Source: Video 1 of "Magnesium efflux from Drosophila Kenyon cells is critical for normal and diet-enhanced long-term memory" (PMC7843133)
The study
The authors study dietary magnesium and memory in Drosophila, and the fly gene unextended (uex). Its protein, UEX, is related in sequence to the mammalian CNNM family of magnesium transporters.

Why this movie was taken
It tests UEX in cultured human HEK293 cells. Cells were transfected with empty vector, FLAG-tagged human CNNM4 (a known family member, for comparison) or FLAG-tagged fly UEX, grown in extra magnesium, then loaded with 40 mM MgCl2 and the dye Magnesium Green (shown in grey; brighter when intracellular Mg2+ is higher). Four labelled panels: Empty (upper left), CNNM4 (upper right), UEX-1 (lower left), UEX-2 (lower right); the last two are probably two separate UEX fields, but this is not stated. Asterisks in the first frame mark cells found by anti-FLAG staining after imaging to express CNNM4 or UEX; other cells are unmarked. Widefield images were taken every 20 s; the bath was changed to Mg2+-free buffer between the third and fourth frames. The file repeats frames (about 22 distinct). No clock or scale bar is visible.

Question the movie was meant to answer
Does the Magnesium Green signal change after external Mg2+ is removed, and does this differ between marked cells, unmarked cells and the empty-vector control?

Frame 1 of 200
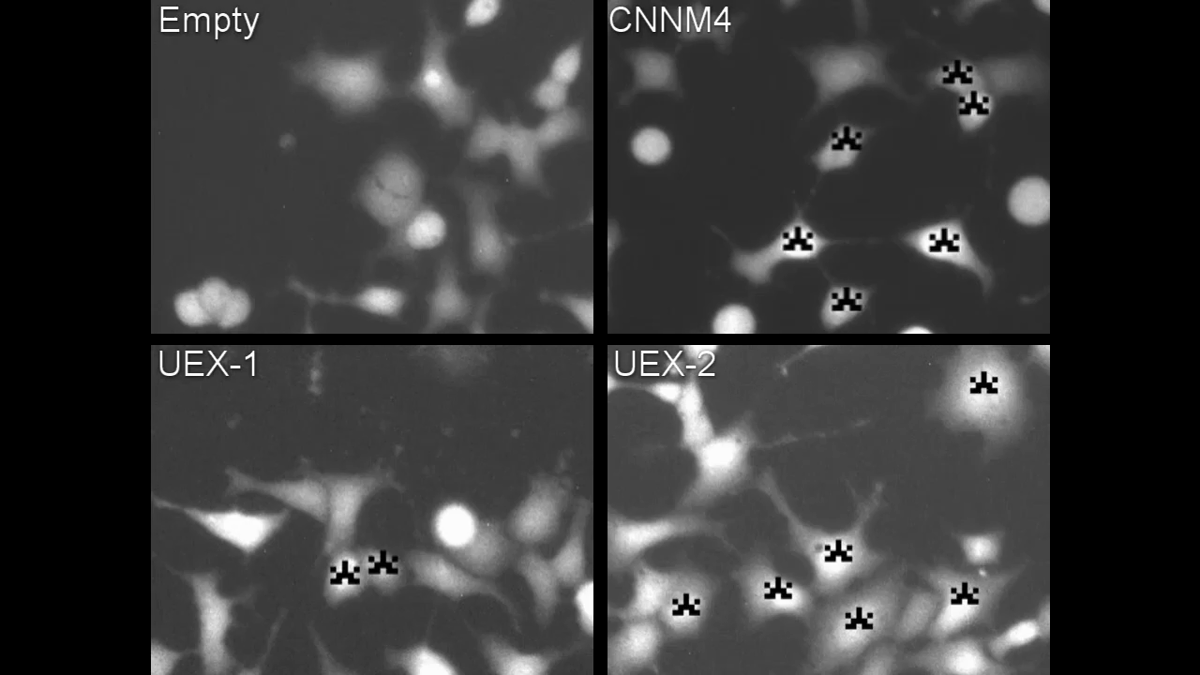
These HEK293 cells hold a magnesium load inside, and the experiment will ask which of them can push it out. Most cellular Mg2+ is bound to ATP, nucleic acids and proteins, leaving a small free pool, usually around a millimolar or below, that Magnesium Green samples. Channels such as TRPM7 let Mg2+ in down the electrical gradient, so export needs energy. In other work, CNNM4 lowers cell Mg2+ when overexpressed, probably by exchanging it for incoming Na+, though whether CNNMs carry Mg2+ themselves is debated. Removing external Mg2+ stops refilling, so an efflux pathway should appear as dye dimming within minutes, while cells with little export should hold their signal.

At this point, with the bath still high in Mg2+, the cells in all four fields are filled with dye, out into their thin processes. The six marked CNNM4 cells, and the two and six marked UEX cells, are not consistently dimmer than unmarked neighbours, so expression has not visibly emptied them under load. Spread cells look attached and intact; rounded ones, perhaps dividing or loosely attached, shine strongly, probably because widefield light sums through their thickness. With a single-wavelength dye, brightness also follows dye loading, so each cell's own change over time is the useful measure.

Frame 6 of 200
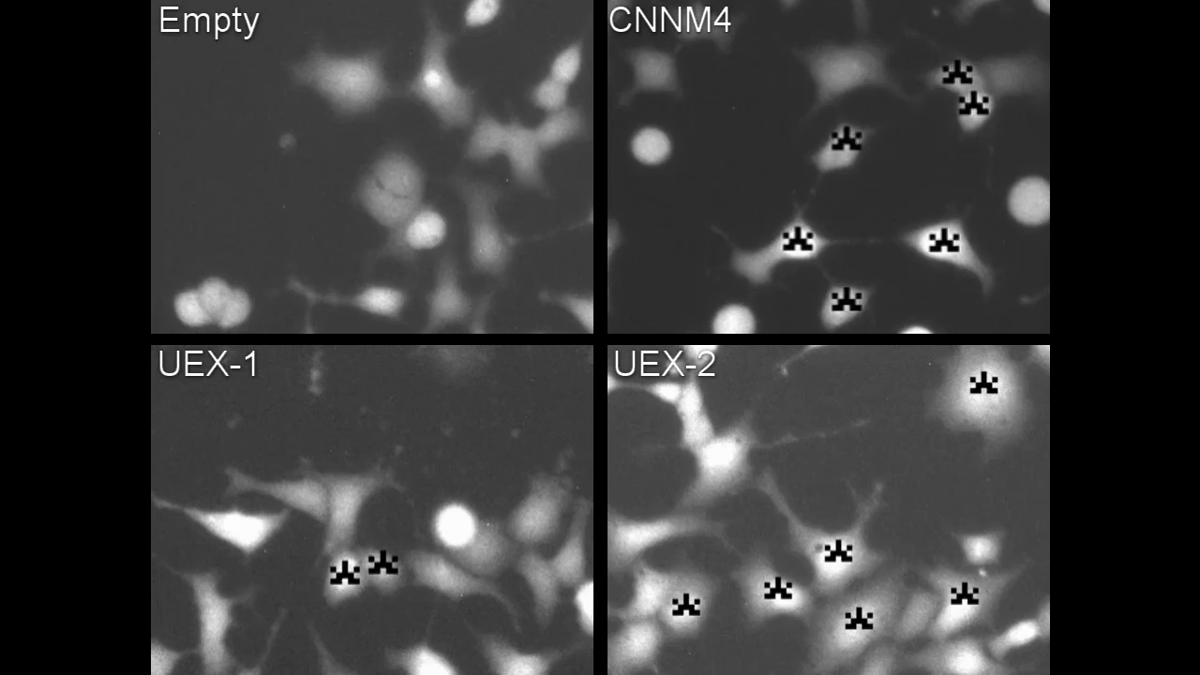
The cells show no change in Magnesium Green signal in any field, and this probably tells us nothing yet about Mg2+ handling. The file appears to hold about 16 real exposures spread over 200 frames, each shown for twelve or thirteen, and the asterisks belonging to the first one are still present, so this is the same moment before the bath change. The unchanged signal in the marked CNNM4 and UEX cells therefore cannot be read as a stable baseline or as a lack of transport. While the bath is high in Mg2+, any export could in any case be hidden by continued entry. The next two real exposures, 20 s apart and still before Mg2+ removal, should give the baseline, including any slow dimming from bleaching or dye leakage that unmarked and empty-vector cells would share.

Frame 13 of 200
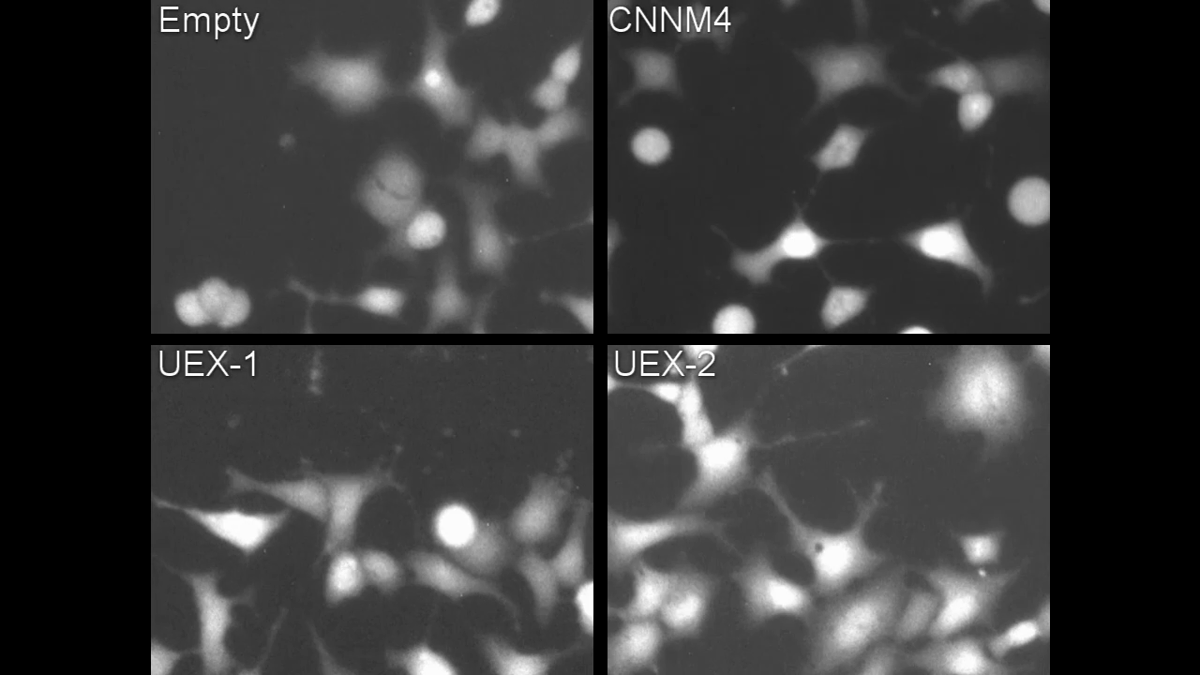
The CNNM4- and UEX-expressing cells are holding their Mg2+ load about as well as their neighbours, as expected while the high-Mg2+ bath can replace what they export. This is probably the second real exposure, 20 s after the first and still before the bath change. Magnesium Green stays about as bright in marked, unmarked and empty-vector cells, so bleaching and dye leakage look small over this one interval.

With the asterisks gone, the marked cell bodies can be seen whole. Two CNNM4 cells are among the brightest in their field, which supports the view that expression alone has not emptied them; heavier dye loading or greater thickness could also keep them bright. Their centres look saturated, so a small early fall could be missed there. A round dye-poor spot in one marked UEX-2 cell, probably a vacuole, looks sharper, but a slight focus shift could explain that.

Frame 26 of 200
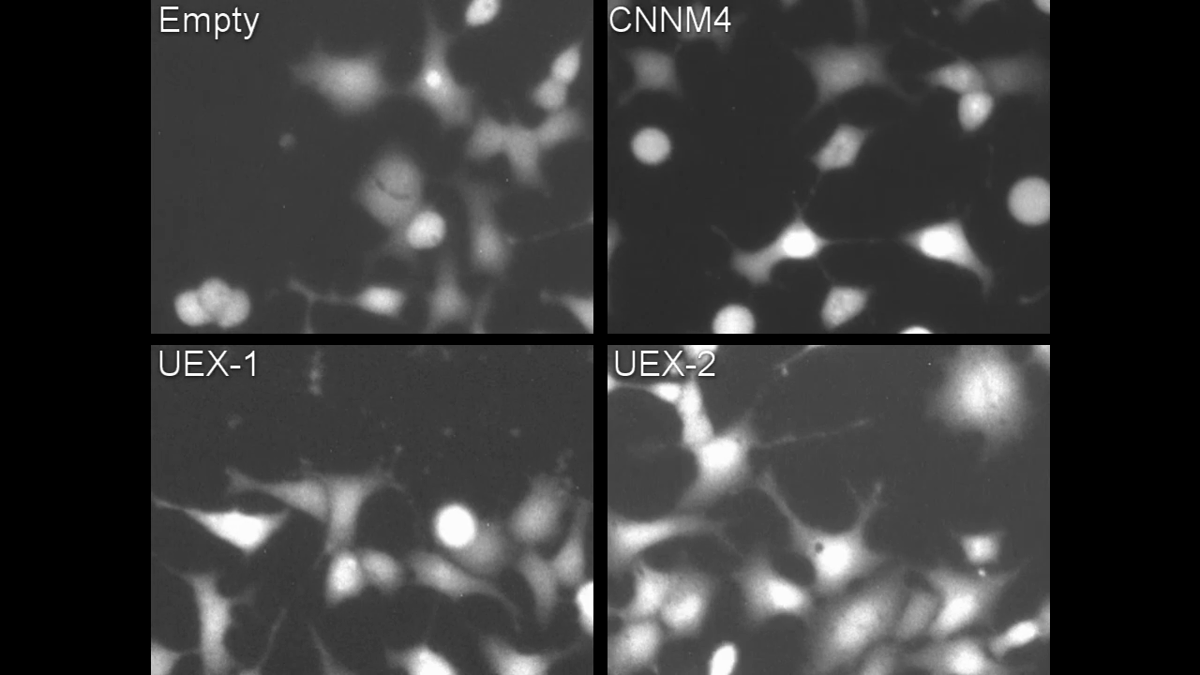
The attached cells keep their Mg2+ load through what is probably the third and last exposure before the bath change. Over roughly 40 s, marked CNNM4 and UEX cells, their unmarked neighbours and the empty-vector cells show no clear fall in Magnesium Green, as expected if entry from the high-Mg2+ bath matches any export. The flat signal also means that bleaching and dye leakage are slow, so a prompt fall confined to expressing cells after Mg2+ removal would be hard to blame on either. Saturated cells, such as the two brightest CNNM4 cells, could still hide a small change.

One bright, elongated cell is new at the lower edge of the UEX-2 field, where there was empty background one exposure earlier. It probably drifted in as a loose, dye-filled cell, since crawling is too slow for this; it is not evidence of a Mg2+ rise. The vacuole-like spot persists without clear change.

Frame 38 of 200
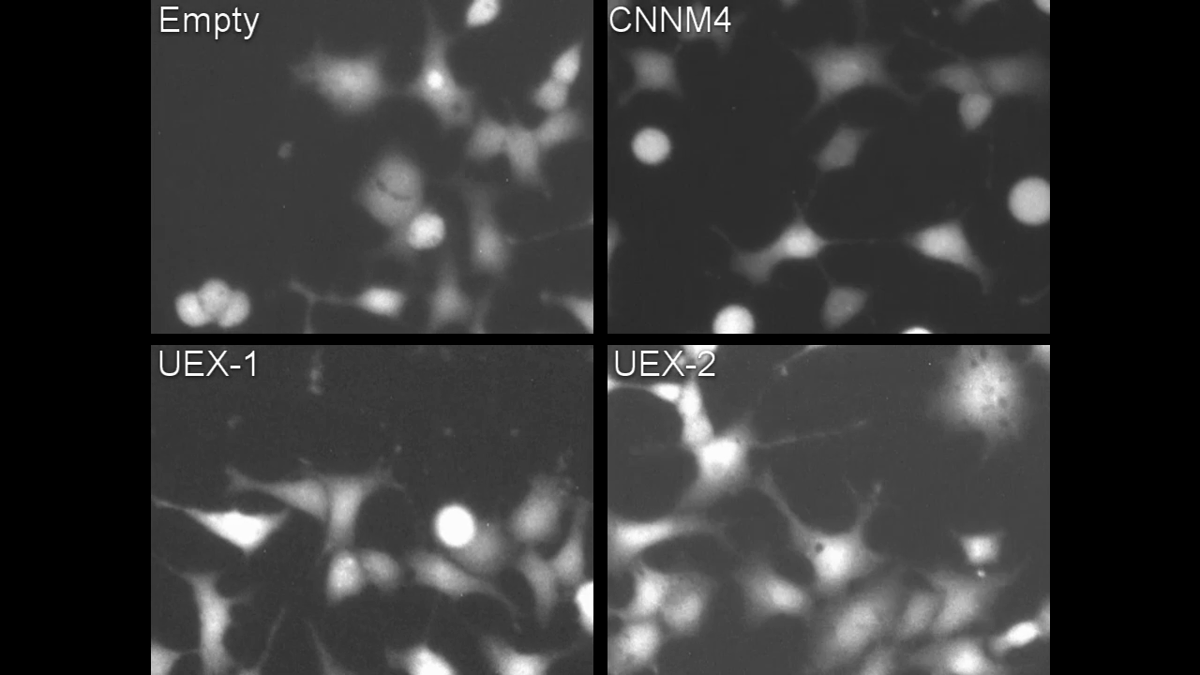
The CNNM4 cells are now losing free Mg2+, probably because removing Mg2+ from the bath stopped refilling and left their export unopposed. Within one 20 s interval, Magnesium Green falls to about half in the four unsaturated marked cells, including both small polygonal ones, and it drops in the two brightest, whose saturated starting signal hides part of the loss. Unmarked spread cells and rounded cells in the same field change by only 1-2%, as do most empty-vector cells, so bleaching or a general bath effect cannot explain it. The speed makes transport across the plasma membrane likely. Whether CNNM4 carries Mg2+ itself or drives another exporter is not resolved.

UEX cells respond too, but more slowly. The two marked UEX-1 cells lose about 15-20% while their unmarked neighbours hold, and four of the marked UEX-2 cells lose about 25-40%; the branched cell, saturated at the start, falls least.

The loose UEX-2 cell is gone, probably washed away during the exchange. New dye-poor spots, perhaps vacuoles, appear in the large, spread UEX-2 cell and in an empty-vector cell, so they are not specific to UEX.

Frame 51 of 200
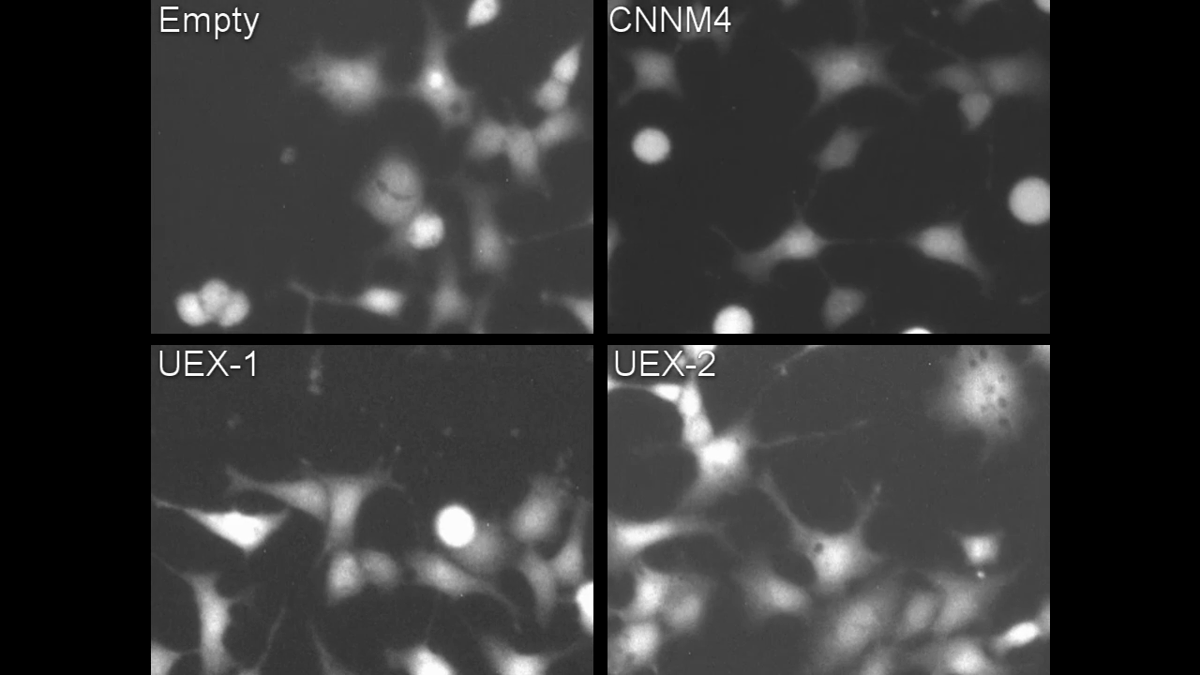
The CNNM4 cells are already slowing in their loss of free Mg2+. Over this 20 s, the four unsaturated marked cells fall only from about half to about 40% of their starting Magnesium Green, and the two brightest fall again now that they are out of saturation. Slowing is expected as the free pool shrinks: the exporter has less substrate, and Mg2+ released from ATP and other buffers partly refills the pool.

UEX cells are on an earlier part of a slower curve. The two marked UEX-1 cells drop by a further 13-14% of their starting signal, to about 70%, beside unmarked cells that hold. All six marked UEX-2 cells dim as well, supporting a slower UEX-linked loss.

Rounded cells in the CNNM4 and empty-vector fields brighten by a few per cent as their outlines begin to shrink. They are probably losing water after the buffer change, which concentrates the dye without adding Mg2+.

The dye-poor spots in the large, spread UEX-2 cell become sharper, as does one in an empty-vector cell. Swelling vacuoles would do this, but so would thinning of the cell around existing ones or slight refocusing; either way UEX is not required.

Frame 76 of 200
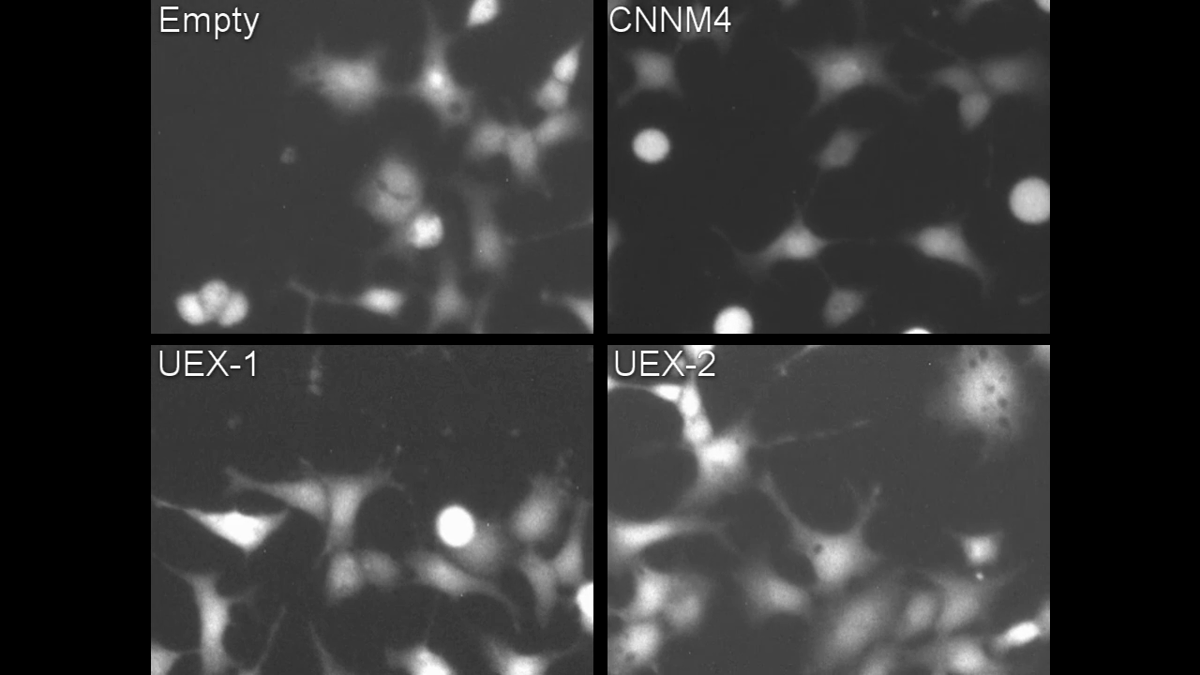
The CNNM4 cells have reached a floor while the UEX cells are still losing Mg2+. Over about 40 s, Magnesium Green stays flat at about 40% of its starting level in the four unsaturated CNNM4 cells and falls only slightly in the two brightest. That fits export balanced by Mg2+ released from internal buffers. The thin sheet beside one bright CNNM4 cell fades and narrows; its high surface-to-volume ratio would favour fast loss, but retraction would look the same.

The two marked UEX-1 cells fall steadily from about 70% to 55%, while unmarked neighbours lose only a few per cent. Marked UEX-2 cells dim further too, most clearly the branched cell and the one below it, but the steps are getting smaller. The unmarked bright cell above the branched one dims by only about 5%. So UEX cells approach their low level over a minute or more, where CNNM4 cells needed 20-40 s.

Rounded cells keep shrinking and brightening, and an empty-vector cell fades around its vacuole-like spot as a cleft widens across another. Cells are changing shape or volume in every condition, so small brightness changes elsewhere need not be Mg2+ transport.

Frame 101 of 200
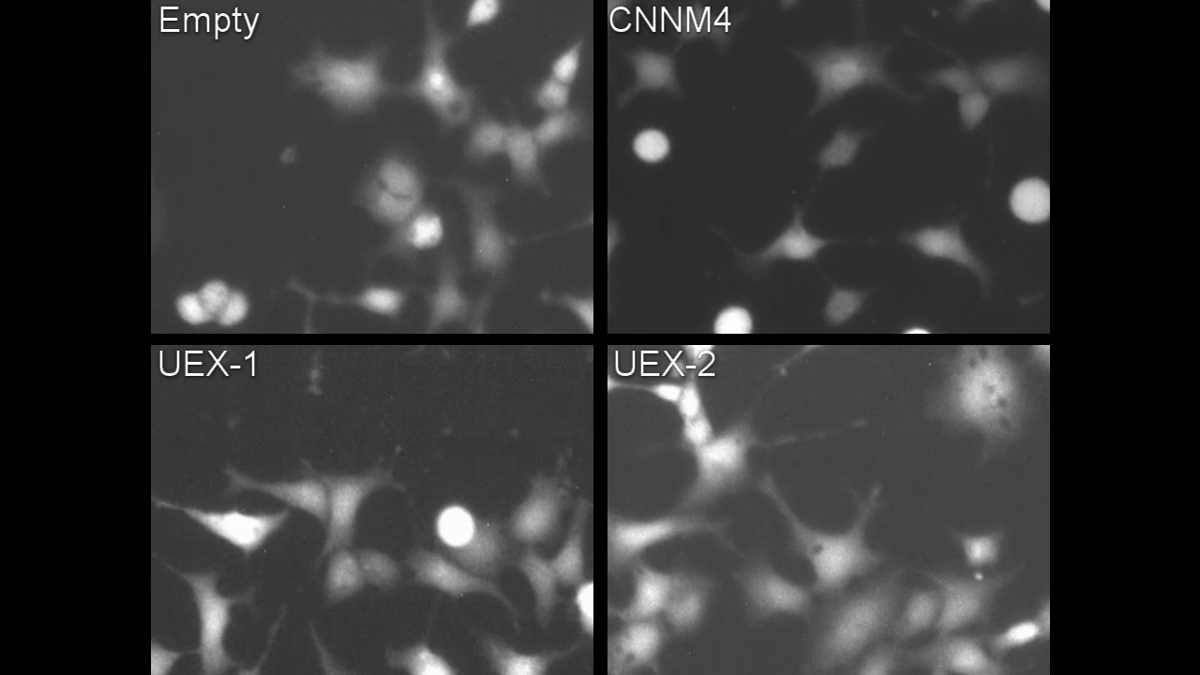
The UEX cells are now approaching a plateau of their own. Over about 40 s, the two marked UEX-1 cells slow from about 55% to 49% of their starting Magnesium Green, and marked UEX-2 cells lose only about 4% more of theirs. The CNNM4 cells, already at their floor, stay near 40%. Two cell groups that lost Mg2+ at different speeds are therefore ending at fairly similar levels, as expected if UEX cells export more slowly toward a common limit. That limit could be buffer release matching export, a weakening driving gradient, or the weak fluorescence Magnesium Green keeps without Mg2+.

Unmarked spread cells in the UEX and CNNM4 fields drift down by a few per cent, and empty-vector cells by about 2%, so slow leakage, bleaching or native export is small beside the expressing cells' loss.

In the large, spread UEX-2 cell, two small dye-poor spots fade while the larger ones stay in place. Small vacuoles may have shrunk or moved out of focus. The rounded cells shrink and brighten a little more, so volume adjustment is also slowing.

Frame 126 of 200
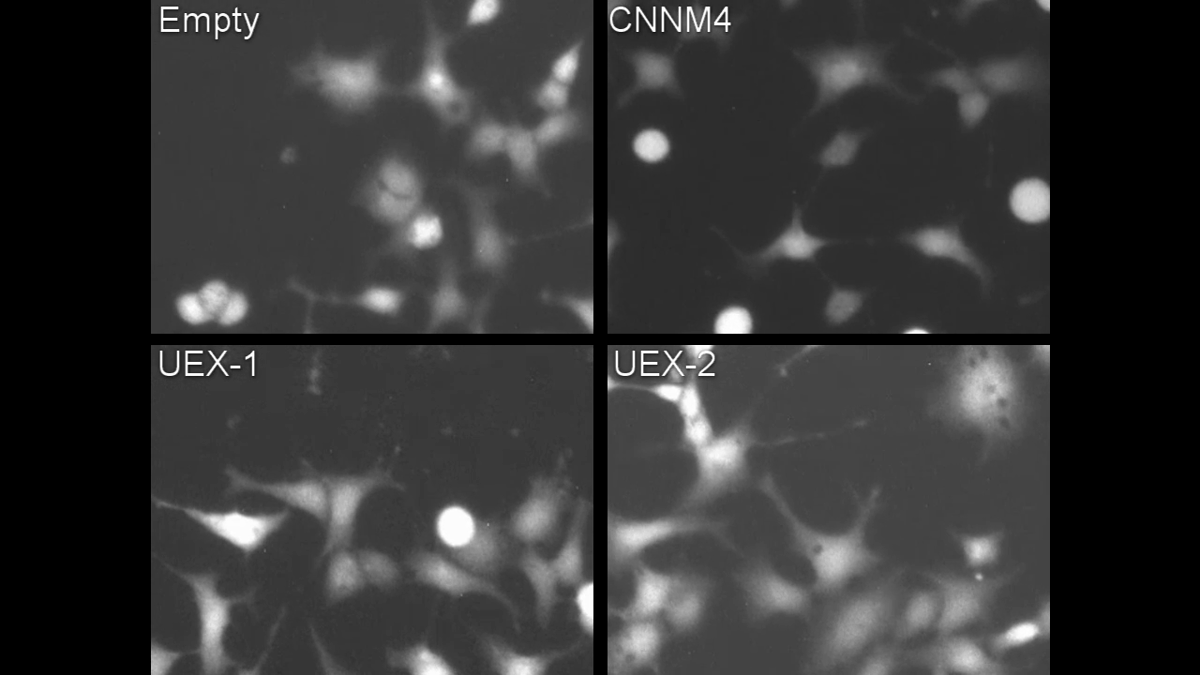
The CNNM4 cells stay at their low plateau, with no clear further fall in Magnesium Green over about 40 s in either the two brighter marked cells or the dim polygonal ones. This flat phase strengthens the case that the early drop was Mg2+ loss: dye leakage or bleaching fast enough to cause it should have kept dimming these cells. Net export has probably become very small, either because release from buffers balances it or because the driving gradient has weakened. A dye signal near its Mg2+-free floor could look the same. The two groups still differ in brightness, which may reflect dye loading and thickness as much as free Mg2+.

Marked UEX-1 cells are now flat too, at about half their starting signal, and UEX-2 cells dim very little. Both UEX groups have thus reached a plateau about a minute or more after the CNNM4 cells did. Empty-vector cells hold steady. The larger vacuole-like spots in the large, spread UEX-2 cell persist in the same places, so they are stable structures rather than a passing effect of the bath change.

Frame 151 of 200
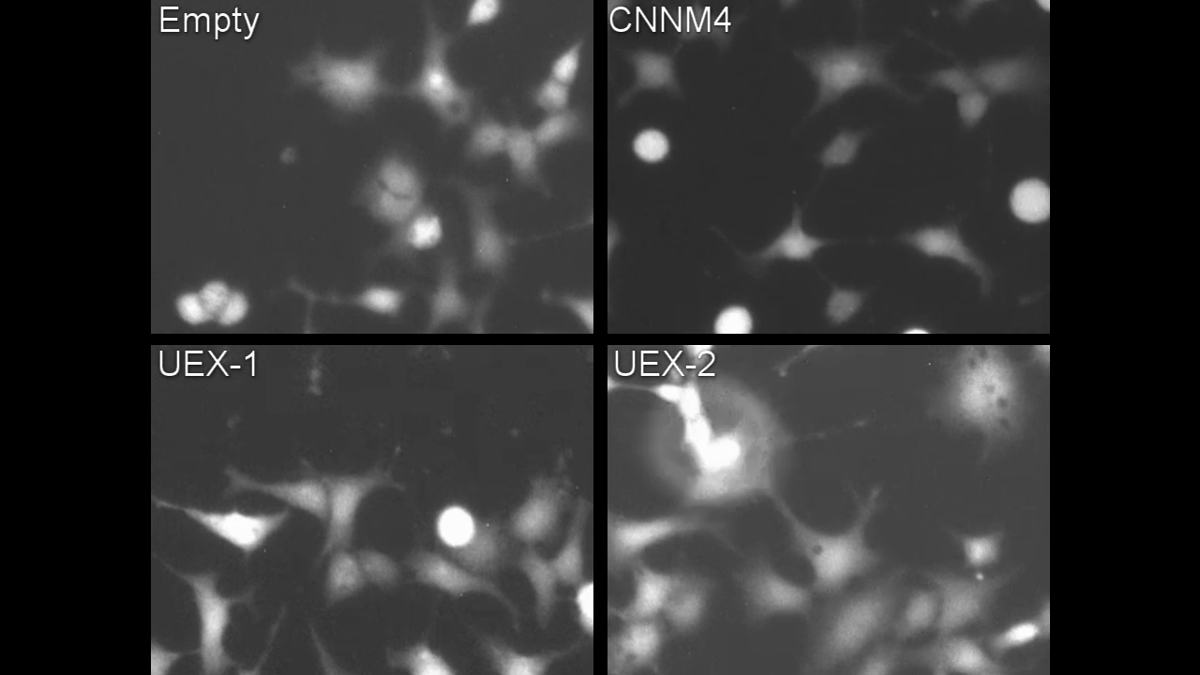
The CNNM4 cells remain at their low plateau. Magnesium Green shows no clear further fall over about 40 s in the two brighter marked cells or the dim polygonal ones, so net Mg2+ export is still close to zero or the dye is near its floor. Both marked UEX-1 cells, empty-vector cells and most UEX-2 cells are also steady, including the branched cell with the vacuole.

The unmarked bright cell above that branched cell, and the chain of cells joined to it, seem to brighten abruptly, but this is probably not Mg2+ re-entry. A broad disc with a diffuse rim now overlies them, and a fainter haze had appeared at the nearby field edge one exposure, 20 s, earlier. A loose, dye-filled cell has probably drifted in above the focal plane, adding its blurred light to theirs. Dye spilling from a lysing cell is less likely, because the haze came first from outside the cluster and the attached cells keep their outlines. Mg2+ in these cells cannot be judged while they are covered.

